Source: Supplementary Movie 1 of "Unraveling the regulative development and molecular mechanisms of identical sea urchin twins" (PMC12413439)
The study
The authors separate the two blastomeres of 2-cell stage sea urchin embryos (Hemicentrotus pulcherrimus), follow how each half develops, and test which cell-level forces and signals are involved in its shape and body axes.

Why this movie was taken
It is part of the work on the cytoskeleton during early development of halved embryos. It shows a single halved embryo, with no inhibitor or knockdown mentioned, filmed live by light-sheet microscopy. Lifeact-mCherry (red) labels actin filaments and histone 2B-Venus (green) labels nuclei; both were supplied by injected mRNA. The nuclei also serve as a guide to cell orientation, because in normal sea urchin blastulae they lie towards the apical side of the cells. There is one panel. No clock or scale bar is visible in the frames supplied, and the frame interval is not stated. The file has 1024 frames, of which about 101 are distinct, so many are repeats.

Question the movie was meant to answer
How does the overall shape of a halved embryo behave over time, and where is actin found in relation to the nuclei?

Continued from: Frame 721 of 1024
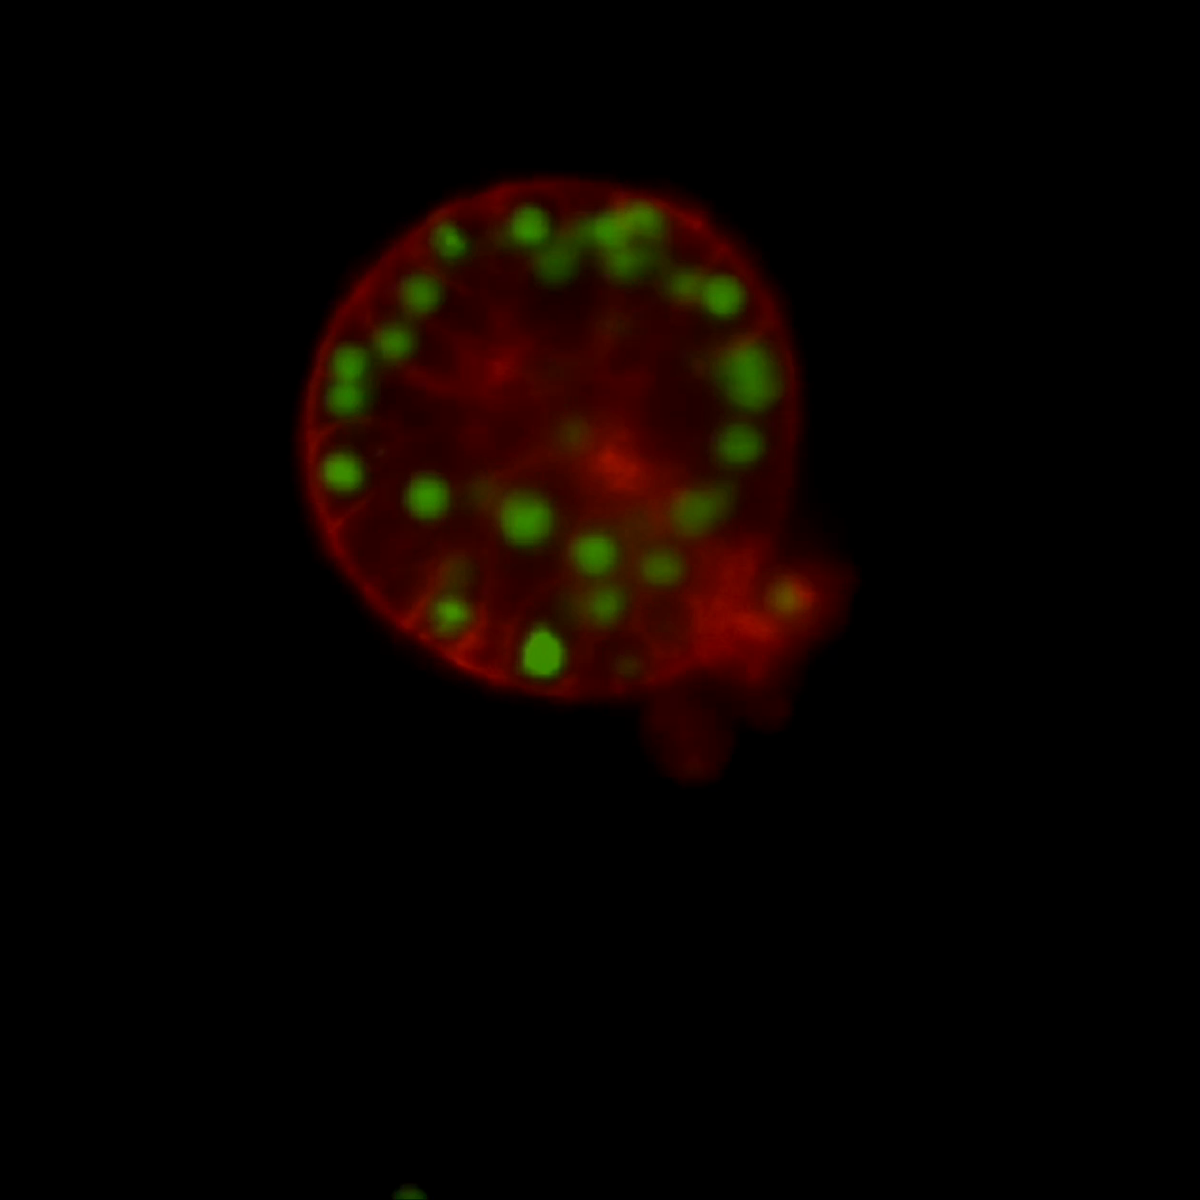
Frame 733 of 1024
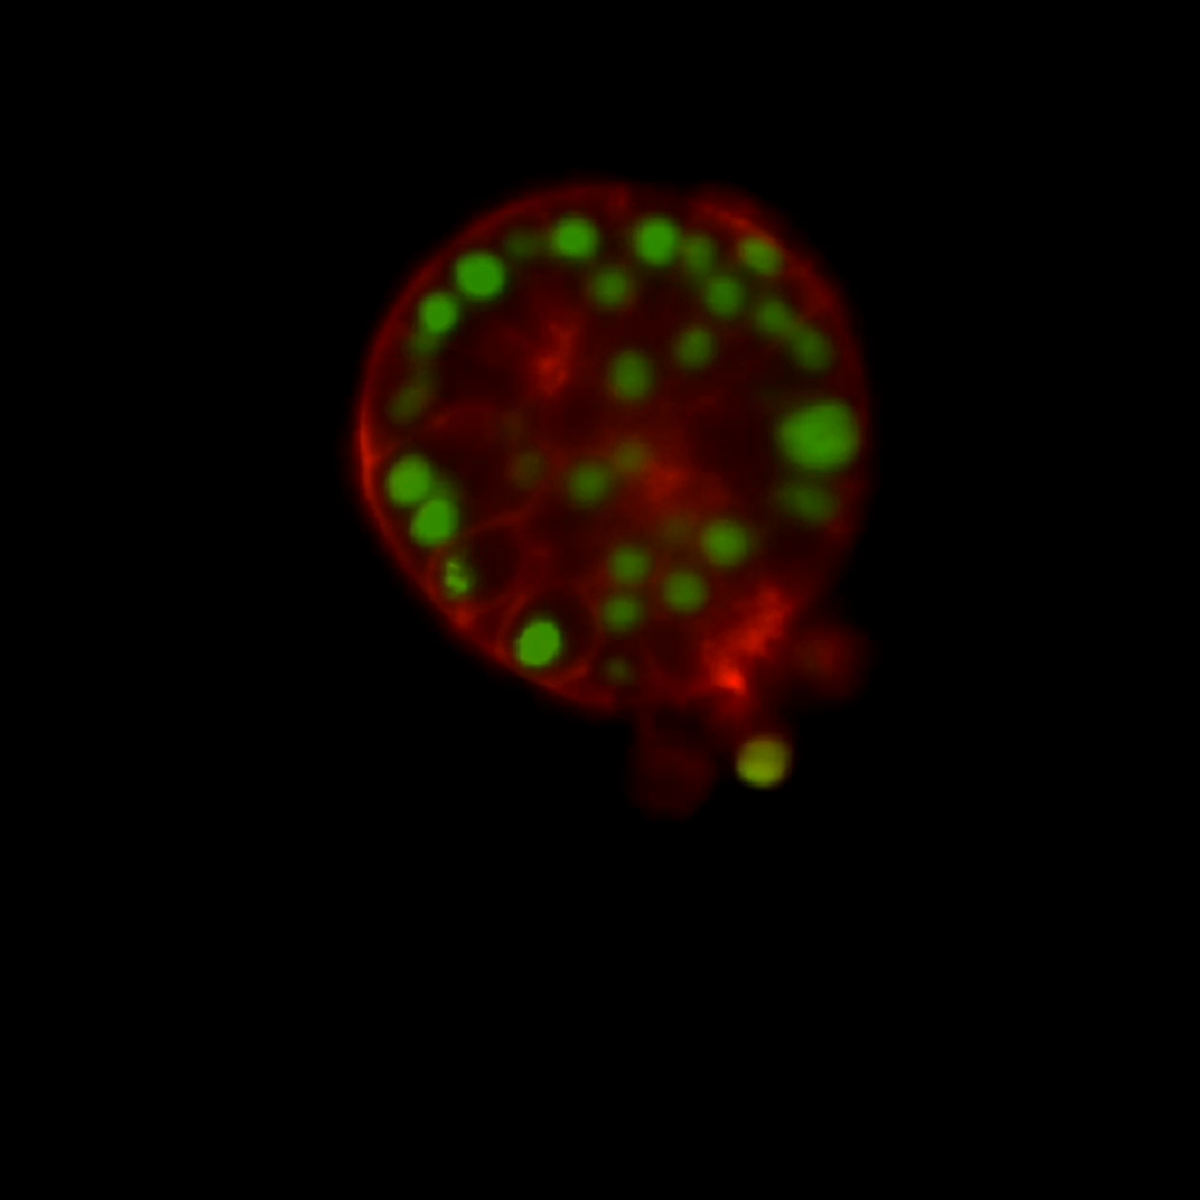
The half embryo stays closed and round in this section while its F-actin gathers more tightly at the former ragged end. The diffuse mass there condenses into a bright, jagged Lifeact band between the sheet and the loose material. This could be contractile cortex sealing the base of that material, but a change of depth could also sharpen it. The loose nucleus gives way to a round body just outside that carries both labels, probably a rounded or dying cell.

Inside, the actin focus farther from the ragged end sharpens as the other dims, but several nuclei now lie between them. Either the section is more oblique or some cells remain unaligned, so the inner actin is less securely basal here.

The embryo turns by about another 15° in the plane, carrying new cells onto the lower flank. One, rounded and actin-outlined, holds compact chromatin against its outer side, and its neighbour's chromatin is clumped, consistent with mitosis or fragmentation. The oversized nucleus moves round with this turn and is again large and bright, about four times the sectional area of a typical nucleus, so polyploidy or overlap regains support.

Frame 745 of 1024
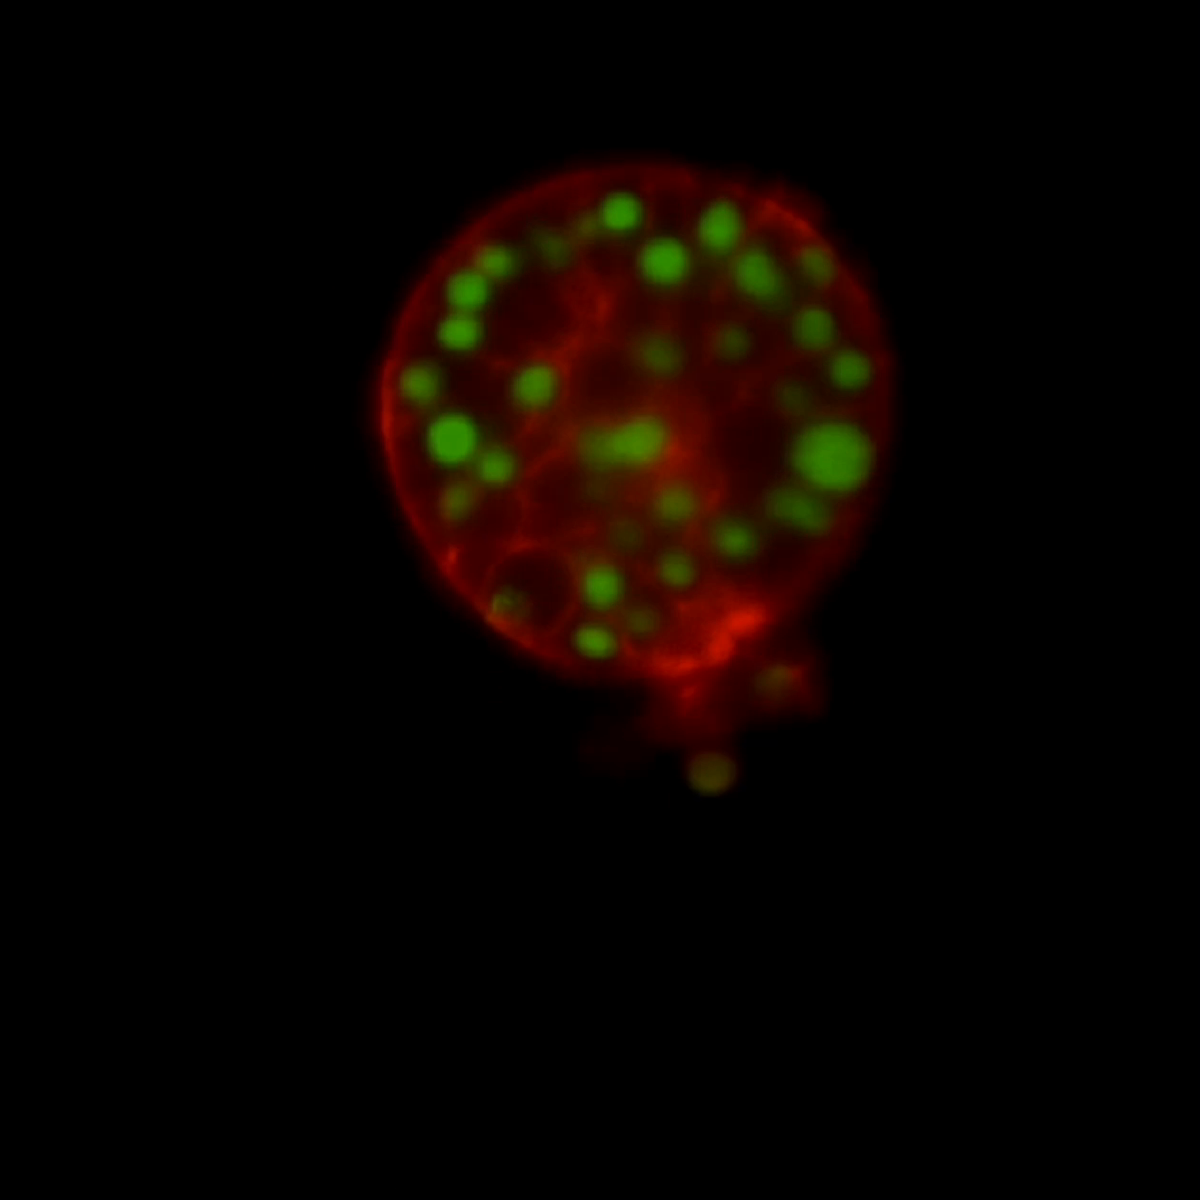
The half embryo holds its closed, round form, and its actin-rich boundary at the former ragged end becomes more complete. The jagged Lifeact band broadens into a curved belt that meets the smooth margin beneath the loose material. Contractile cortex there is probably narrowing the last irregular region, but an actin-rich neck still links it to a lobe holding a faint nucleus, so those cells are not excluded.

Inside, the focus farther from the ragged end loosens into a branching line running toward the centre. Basal ends probably still meet along a narrow seam, although nuclei beside it and the elongated central chromatin, perhaps two overlapping nuclei, show incomplete alignment or an oblique section.

The body turns again, by roughly 12°. On the lower flank only one of the two unusual cells is now clear: a rounded, actin-ringed cell with faint, granular chromatin against its outer side. Either the bright chromatin has slipped out of the section or this is its clumped neighbour, so its fate cannot be followed. Two nearby nuclei could be daughters of the other cell, but no separation was seen. The oversized nucleus persists as one smooth, round body, which favours polyploidy over overlap.

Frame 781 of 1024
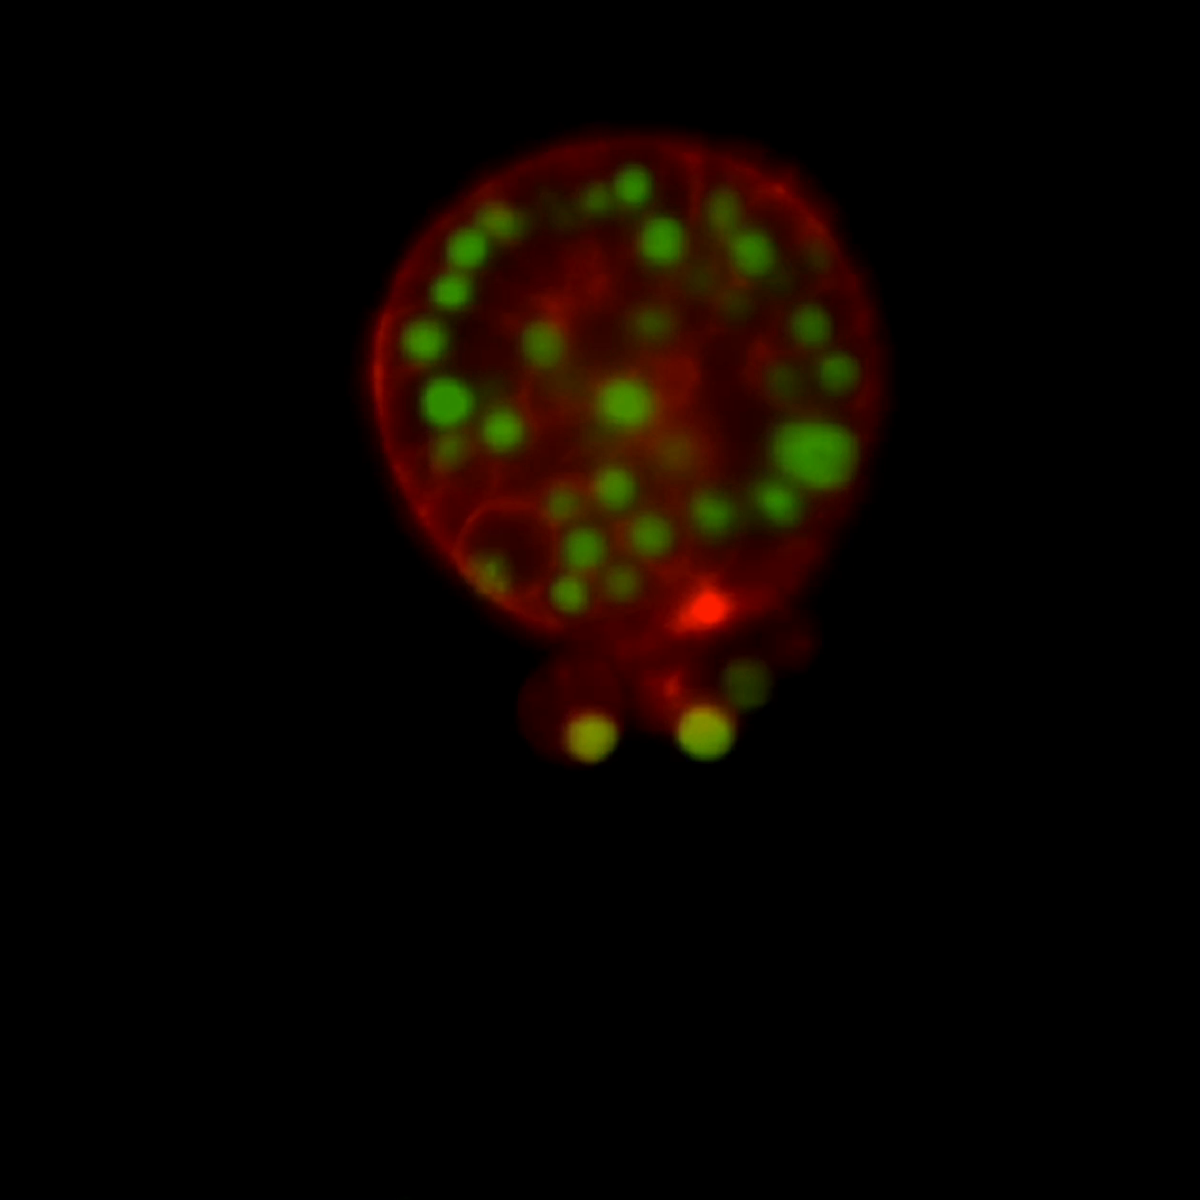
The half embryo keeps its closed, round form while F-actin at its former ragged end collapses from a curved belt into one compact, very bright focus. Most of this happens early, and the focus then persists, so it is not flicker. It lies between the nearest nuclei and the margin, so it probably marks contractile apical cortex pinching the last irregular region shut, although a collapsed cell could look similar.

Outside, the loose lobe now reads as separate rounded cells, one pale with off-centre chromatin. Smooth, compact bodies carrying both labels suggest condensed, dying cells more than integrating ones, though depth affects their brightness.

In the actin-ringed flank cell, chromatin goes from faint to a bright mass, then turns granular and faint again without dividing. A nucleus that dims and returns in this way is probably moving in and out of the section, so neither arrested mitosis nor degeneration is favoured yet. The elongated central chromatin briefly shows as two nuclei, supporting overlap. The oversized nucleus becomes boxier and mottled, so I overstated its smooth, single form. The inner actin line fades into diffuse patches, leaving no clear cavity.

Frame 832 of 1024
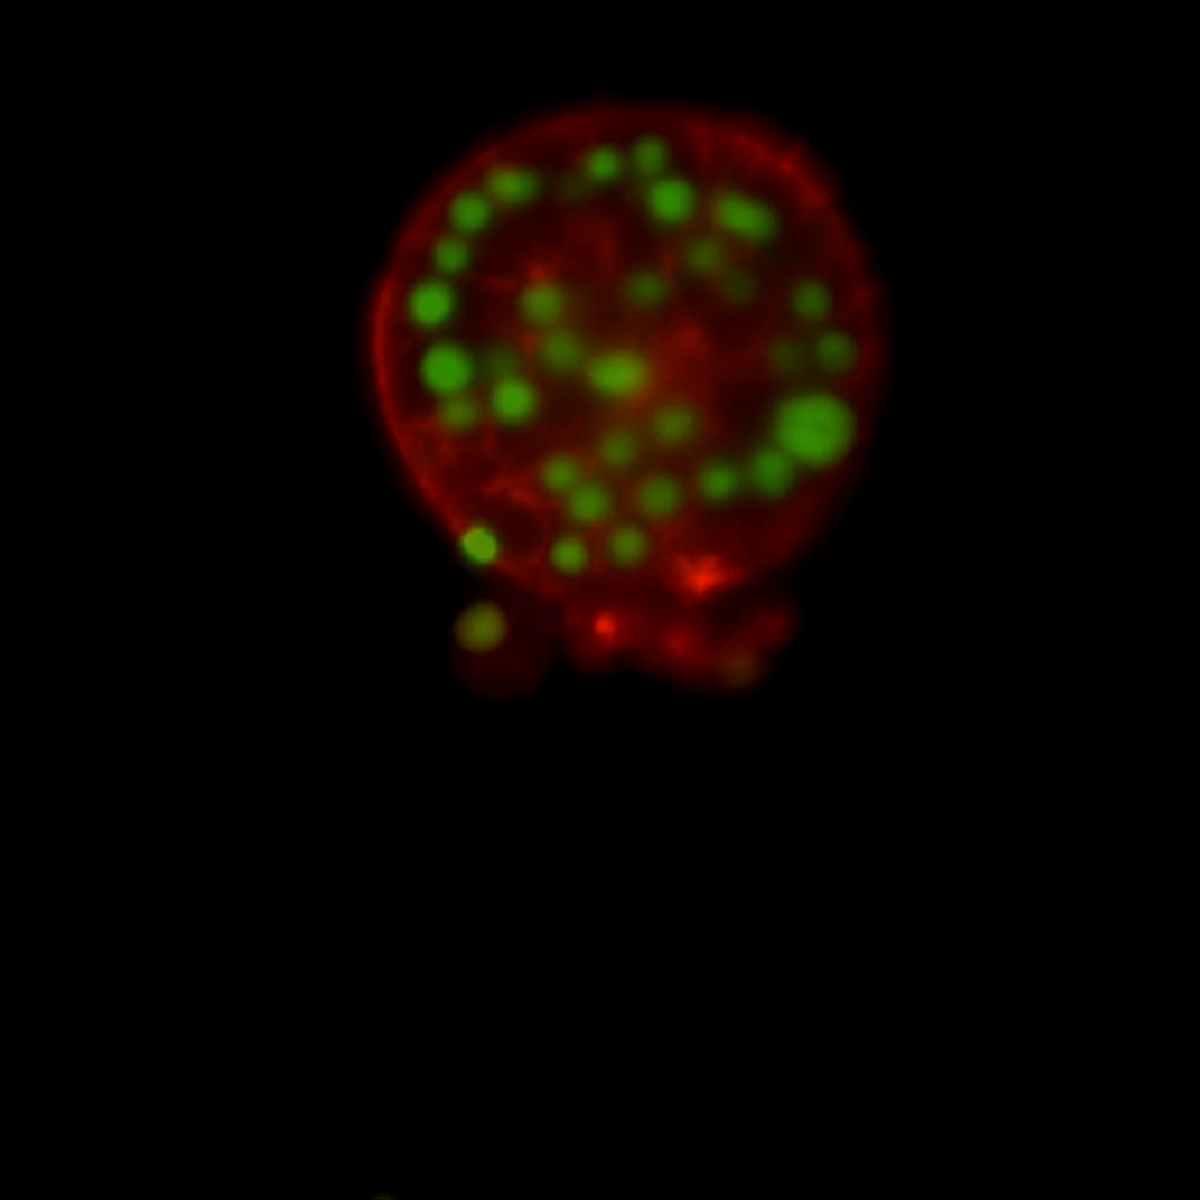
The half embryo keeps its round, closed form in this section, so the sheet now looks mechanically stable even though its former ragged end remains untidy. Most peripheral nuclei keep their order beneath the Lifeact outline, consistent with settled outward-facing apical sides. Inner actin stays diffuse, and several nuclei still lie deep without a clear blastocoel.

The bright actin focus dims and frays at the base of the loose material, while a streak within that material shortens into a second spot. Because such foci also form outside the sheet, my reading of the first as a pinching apical cortex was too confident; both could be collapsing cell cortex. The loose cells remain attached as an irregular clump, with a pale cell and its chromatin back in view.

On the lower flank, the actin ring loses its smooth, round contour as compact chromatin comes to sit at the very margin. This may be a degenerating cell being extruded, but its chromatin switches between faint and bright, so depth contributes. The oversized nucleus shows a faint internal cleft without separating.

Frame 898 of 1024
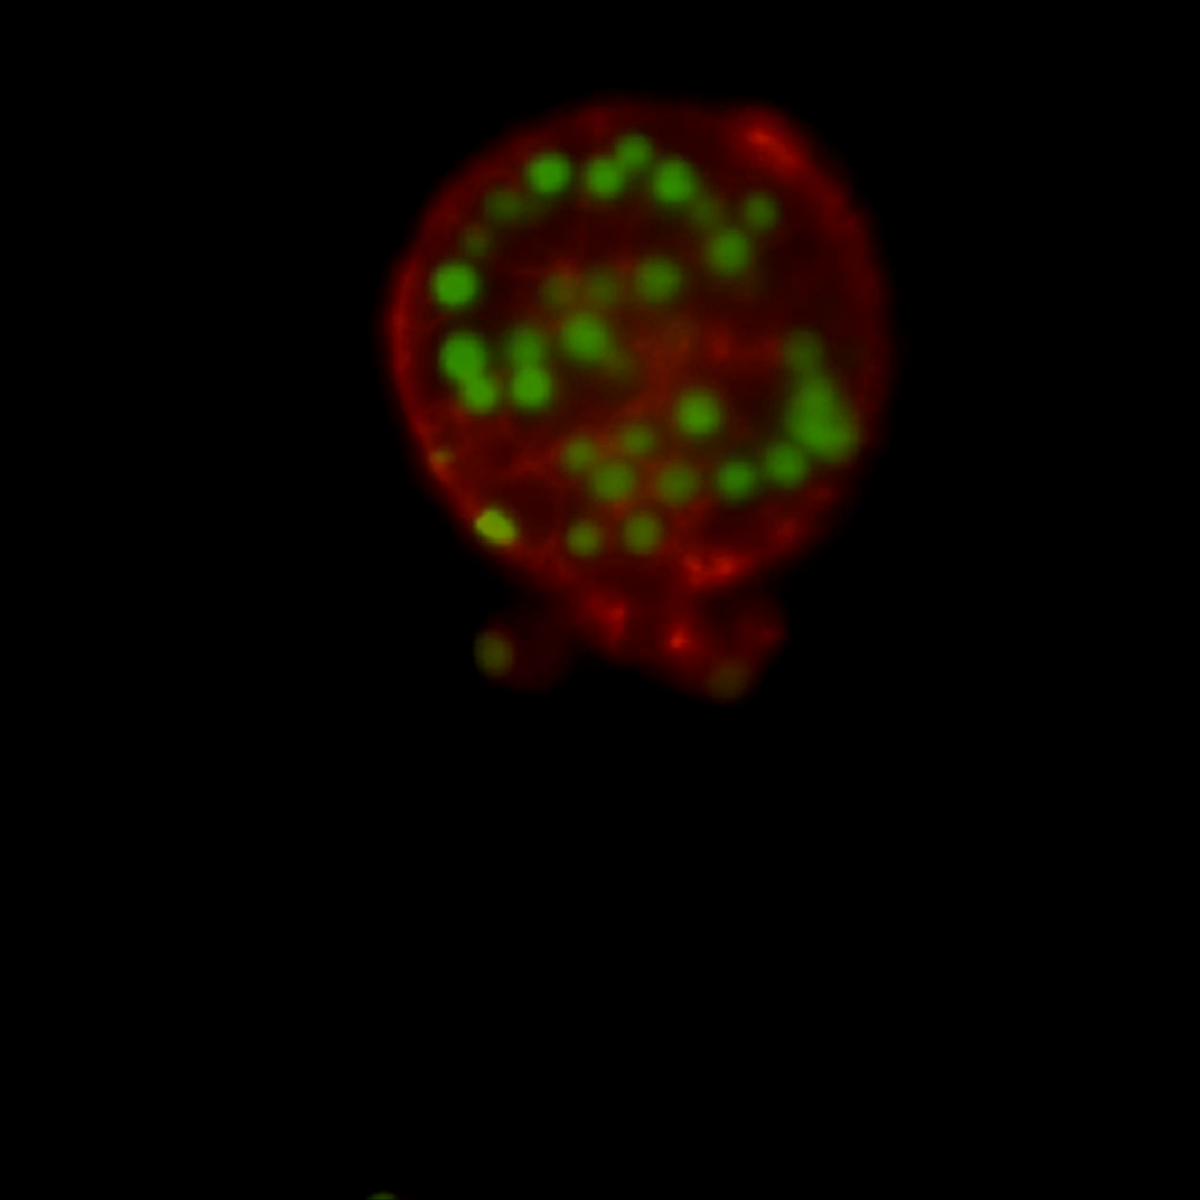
The half embryo keeps its closed, round shape in the last new section, while actin and nuclei shift locally. This section arrives near frame 843 and is then simply repeated, so the stillness that follows says nothing about the embryo's stability or fate. At the former ragged end, the bright Lifeact focus spreads into dimmer patches at the base of the loose cells, which stay attached. A new, thicker actin patch appears on the flank far from them, where the outline bulges slightly and the nearest nuclei lie well inside. This could be local apical contraction, but a tilted section through the cortex would look similar.

On the lower flank, the compact chromatin now lies flattened along the margin beside a dark, rounded space, and a tiny histone-labelled fragment appears farther along. That favours degeneration or extrusion over normal mitosis, though no cell leaves. The oversized nucleus now appears as a tapering, lobed mass, reviving overlap of several nuclei over a single polyploid one; no separation is seen. Inner actin remains diffuse, without a clear blastocoel.

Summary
The half embryo turns an open, irregular group of cells into a round epithelium by curling, probably as cortical actomyosin tension passes through cell junctions. No real time is given, so I use frame numbers. At frame 1 one flank is smooth and the other ragged. By frame 169 the body is cupped, and it stays open as a slot between two arms at frame 304. An even bowl at frame 418 gives way to a crescent at 526, so shape change is not steady. The concave face then deepens into a notch and F-actin consolidates there (550–610), while nuclei line the convex flank. The notch's lips come together around 646–658. After a blank gap (659–670) the section is round and closed, and it remains so to the last new image, near 843; later frames repeat it. Loose cells stay attached at the former ragged end. Each image is held for about 12 frames, so every change looks abrupt. The embryo also turned in the plane, by about 30° at 526–550 and 45° at 709–745, and depth shifts add to some changes.

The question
The movie answers this largely for shape. The half embryo goes from irregular (1) to cupped (169–304), crescent (526–610), then closed and round in section, with reversals on the way. This agrees with the authors' caption, flat to cup to sphere, and with green sea urchin halves, which first form open cups that close around the swimming blastula stage (PMC12756454). The moment of sealing is not shown, and one section cannot prove closure in three dimensions.

F-actin occurs on both sides of the nuclei. Overall Lifeact brightness about doubles during the movie, so I compare faces within a frame. Near 418 the concave and convex faces are about equal; at 526–610 the concave band is 1.3–1.6 times brighter, opposite the convex row of nuclei, so it is probably basal. A thinner line outside the nuclei is probably apical. After closure the outer line persists, while inner actin becomes patchy. Basal contraction is plausible, but neither myosin nor tension was measured.

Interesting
1. Faint actin strands fan from the notch toward the convex nuclei (550–646), and some persist inside after closure (709). They could outline wedge-shaped cells whose narrowed basal ends bend the sheet. In later, gastrulating whole embryos of this species, most vegetal-half cells have more F-actin apically (PMC9325501), so basal enrichment may be a transient feature of closure. Moderately sure. Segmenting cells with a membrane marker, imaging myosin and laser-cutting the notch band would test this.

2. Some rounded cells hold condensed chromatin for many time points without dividing: near the ragged end (331–418) and in a flank cell whose actin ring stays distinct (550–646) until a faint nucleus protrudes there (647–658). Another ringed cell (733–832), whose chromatin comes and goes with depth, ends with compact chromatin at the margin (843 on). They could be in delayed mitosis, or dying and being extruded. Low confidence. Tracking in 3D with caspase and phospho-histone H3 markers would distinguish these.

3. After closure no open blastocoel is clear, and several nuclei lie deep (721, 843 on). The other halved embryo of this paper (Supplementary Movie 2) also shows no open cavity in its section, which makes an oblique view a less complete explanation. The cavity may be collapsed or narrow, with some cells unaligned. Low confidence. Full 3D stacks with a basal lamina marker, or dextran filling the cavity, would test it.

